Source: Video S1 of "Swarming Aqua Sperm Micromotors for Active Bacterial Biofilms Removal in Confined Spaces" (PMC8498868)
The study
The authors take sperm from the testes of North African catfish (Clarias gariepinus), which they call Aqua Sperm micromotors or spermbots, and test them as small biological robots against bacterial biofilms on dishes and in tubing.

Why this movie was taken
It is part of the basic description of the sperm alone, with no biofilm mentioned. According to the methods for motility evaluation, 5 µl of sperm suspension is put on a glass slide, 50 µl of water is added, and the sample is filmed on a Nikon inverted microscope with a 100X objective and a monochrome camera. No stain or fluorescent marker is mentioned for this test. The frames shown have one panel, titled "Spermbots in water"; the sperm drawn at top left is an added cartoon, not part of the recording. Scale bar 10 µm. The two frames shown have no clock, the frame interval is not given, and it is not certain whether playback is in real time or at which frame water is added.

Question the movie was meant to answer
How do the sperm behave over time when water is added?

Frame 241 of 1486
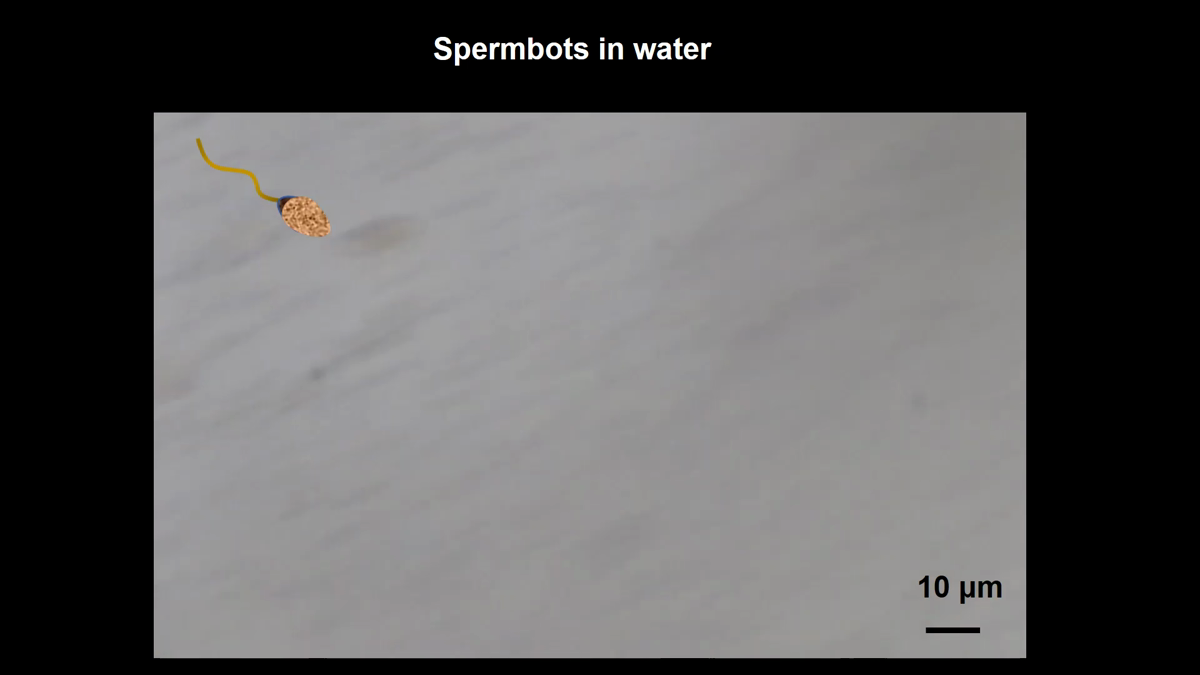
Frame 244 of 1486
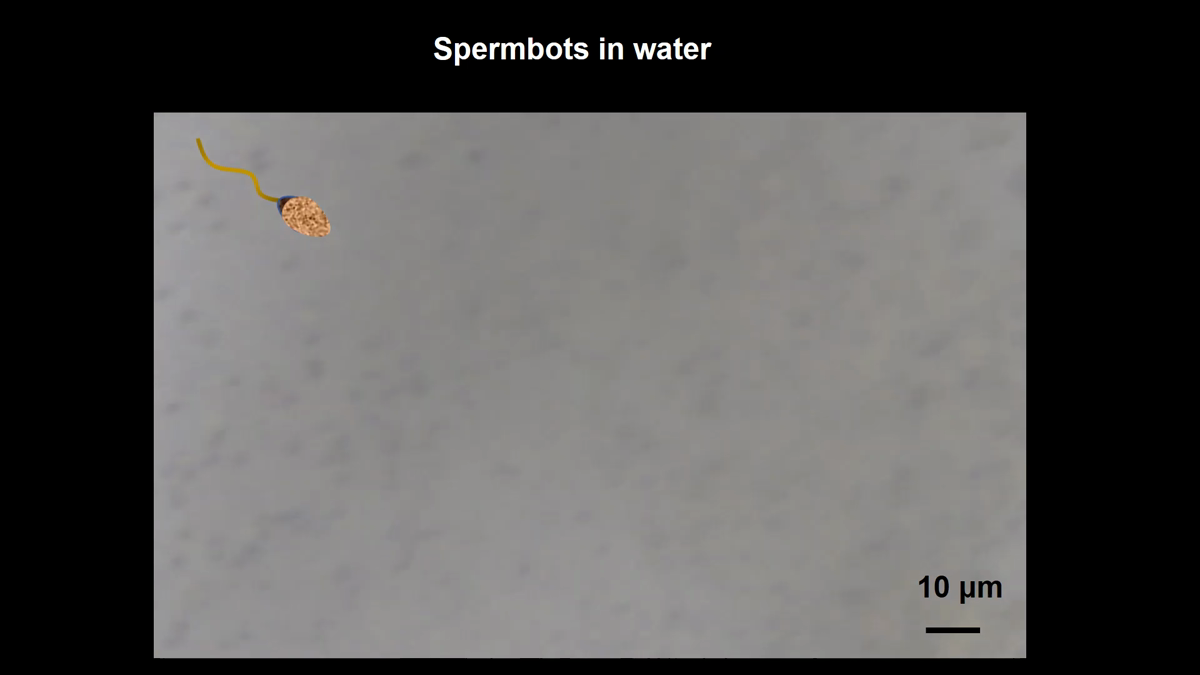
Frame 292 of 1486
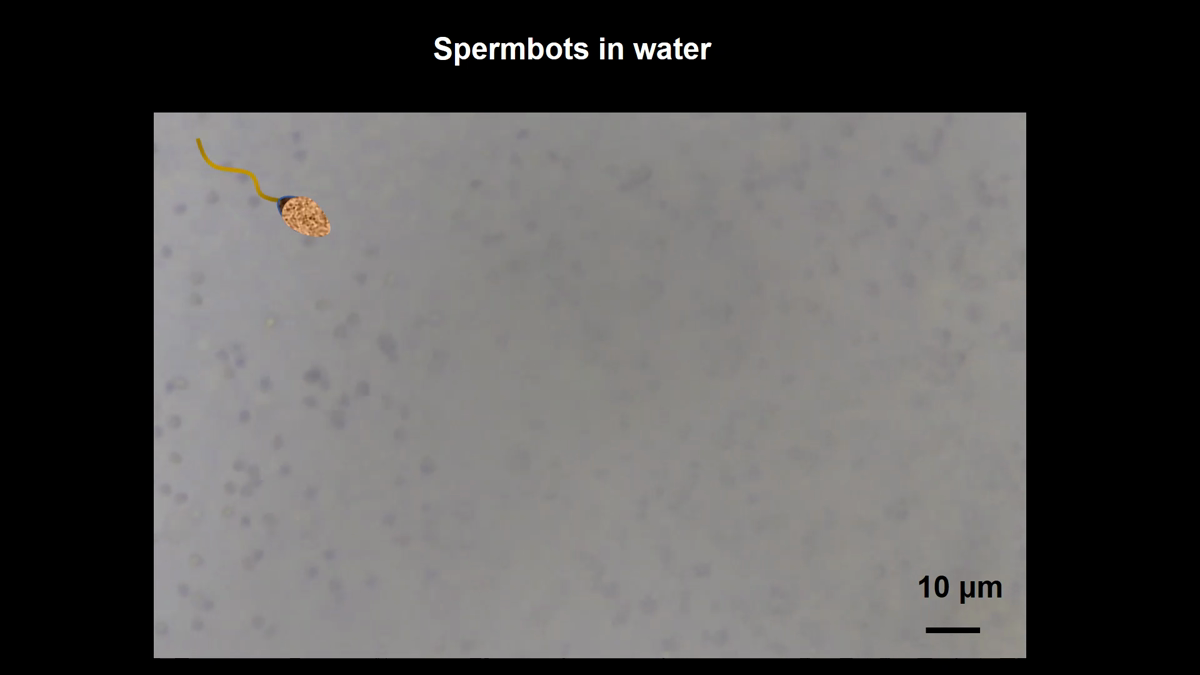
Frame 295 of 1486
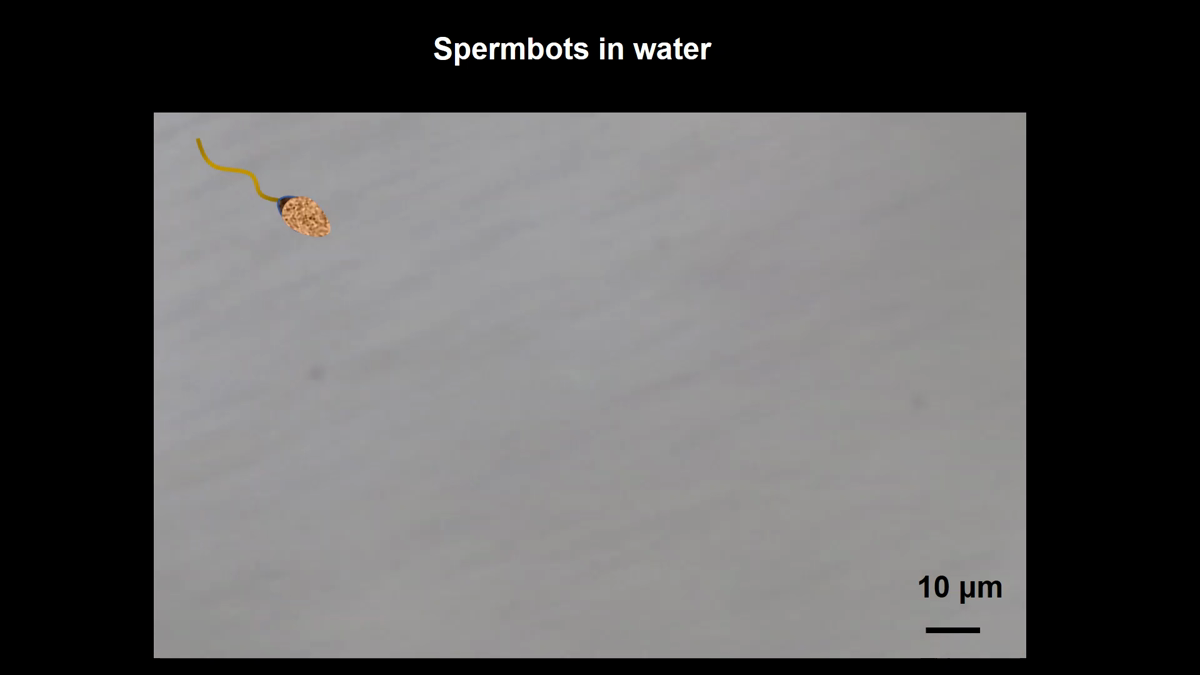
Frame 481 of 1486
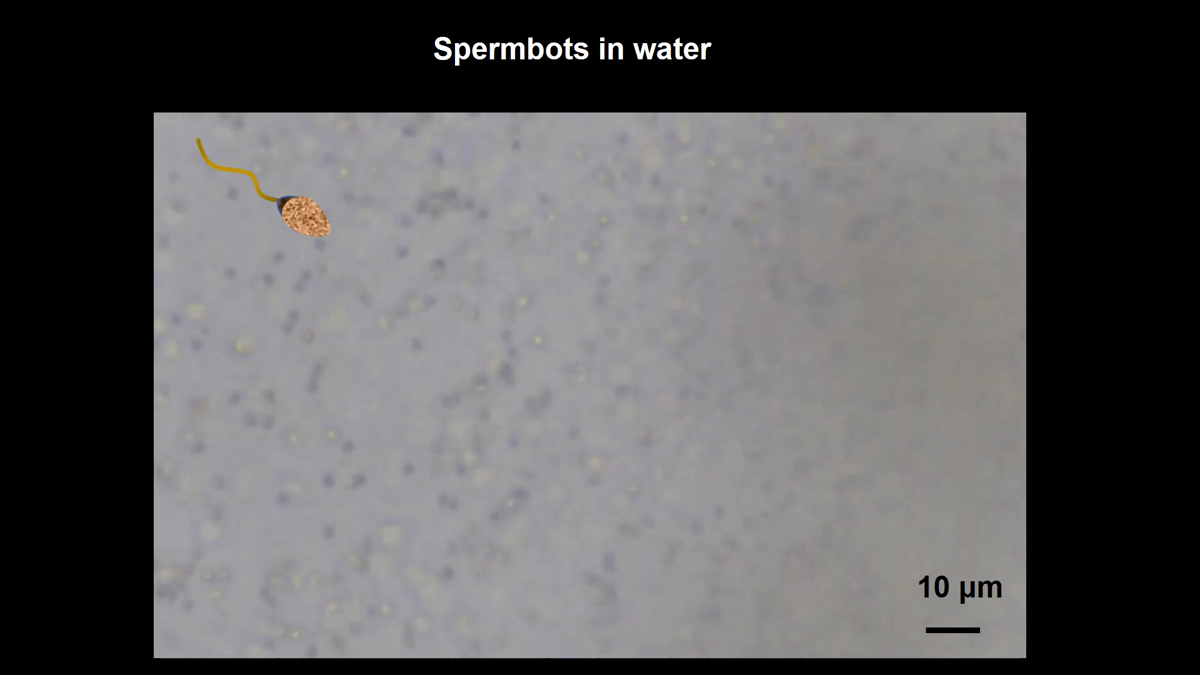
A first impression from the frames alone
Quiet layer becomes vigorously swimming over a short ramp, with no visible activation front. Frames: at 298 nearly half the heads can still be matched three frames later. By about 331 the share is about 15%, near chance, although focus is better. Larger cells in the same fluid mostly drift only 1-2 µm per three frames until about 340, so flow does not explain the loss. Established: low osmolality activates freshwater fish sperm. Inference: activation occurs within tens of frames, either nearly synchronously or behind a front too fast or too deep to see. The ramp could be the dilution time, the cells' own response time or both, and could give a population latency.

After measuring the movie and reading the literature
Catfish sperm speed up over seconds in water
In one recording, catfish sperm that were already partly moving became fully active over about 70 to 90 video frames, which fits the water-triggered start the authors describe, although the moment water reached the cells is unknown.

First, what cannot be tested. No movie shows sperm in isosmotic fluid or immotile sperm treated the same way, nothing marks when water reaches the cells, and there is no clock. So the cause and any latency stay inferred, and the count is one onset in one field.

Freshwater fish sperm are still in the testis and swim when diluted (established). The first reader saw a quiet layer at frame 298 become vigorous by about 331, without a front and with slow flow.

The rise is real. In six undisturbed frame pairs at 259-289, 86-94% of heads are found again three frames later; at 298 it is 79% of 145, and by 355 it equals chance. Contrast improves meanwhile. With local flow removed the fall remains but is slower: 0.70 at 298, 0.40 at 322, 0.43 at 340, about 0.2 from 370, against chance of 0.13-0.23 (5632 head-pairs). The ramp is therefore 70-90 frames, not about 33, and 298 was already partly active.

Three measurements go against the reader. One of three large cells moves 19-26 px, about 4-5 µm, per three frames at some steps from 316, before frame 340. Flow of the heads grows from about 1 to 24 px. Matching is lost slightly later to the right; this survives subtraction of the chance control, 0.12 (0.03-0.20), while the vertical trend does not. One event with a less sharp corner cannot show a front, but 'no front' is not shown either.

Correlation stays near zero to about 565, then recovers to 0.75 by the end, as when sperm stop. This fits activation followed by arrest, at about 75%. Water may have come at the streak at 295 or earlier, for instance near the dark frame 16. The cells before 295 are not those after it, so late viewing, dilution and cell response are mixed.

In a flow-tolerant test, 3 of 5 other movies lose matching lastingly, E. faecalis only dips and recovers, and the tube movie is not testable. In the left storage panel brightness changes at the same time. All contain biofilm, so these are similar cases, not controls.

The source paper already reports immediate start, peak at 15 s and stop at 30 s, citing this movie, and Figure 2 shows tracks at 15 s. It plots no onset. What is left is a rough shape for one onset without a time zero: ordinary, and of low interest.

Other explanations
Probabilities are judgements and the rivals overlap.
1. Sperm partly active before 295, revealed mid-rise by the change of field or focus: 40% as a contributor. For: 0.79 and 0.70 at 298, different cells, contrast rising. Against: further fall within one field.
2. Bulk flow as sole cause: 7%. For: ensemble flow grows from about 1 to 24 px, one tracer reaches 26 px at 322. Against: loss survives local flow correction, but local shear or rotation below the 150 px smoothing is not excluded. Sperm may drive the flow themselves.
3. Defocus or crowding as sole cause: under 5%. Against: contrast and head count rise (145 to about 220), chance flat or falling.
4. Playback change: 3%. No clock; no duplicate sampled frames.
5. Weak left-to-right order of onset (front or mixing): 20%. For: x delay survives chance subtraction. Against: one event, few time points, lower-right corner less sharp, heads in successive frames not independent.

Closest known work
Nearest: PMC8498868 (source, opened): same movie, same species, same activation and stop; no onset curve.
PMC8229466 (zebrafish, passages opened): activation by hypotonic water, flagellar waves at 16 s and gone by 61 s, recording analysed at 15 s; other species, early seconds not shown in passages read.
PMC13565002 (mandarin fish, passages opened): low osmolality activates, motility at 10, 20, 30 s; other species.
Left as new: only the approximate shape of one onset (70-90 frames), with an undefined time zero. Nine searches of ten were used; no open catfish onset curve turned up, which does not show there is none.

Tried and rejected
Narrow 12 px matching: chance reached too early, because flow approached the window. Quadrant-wide flow peaks locked on to the window edge in several frames and were replaced by locally smoothed flow; a check failed on an index limit. Earlier statement that tracers move only 3-15 px to frame 337: wrong for the third cell, corrected. Earlier statement that the front trend is largely a chance bias: true for y, not for x. Raw correlation in other movies mixed drift and fixed dust; repeated with a patch search after subtracting the median image. The left storage panel loses matching while brightness swings 120 to 93 to 112, so illumination or focus change is a confounder there. Working positive controls: quiet pairs at 259-289 and the late recovery. Not run: frame-by-frame tracking, since only every third frame is available.

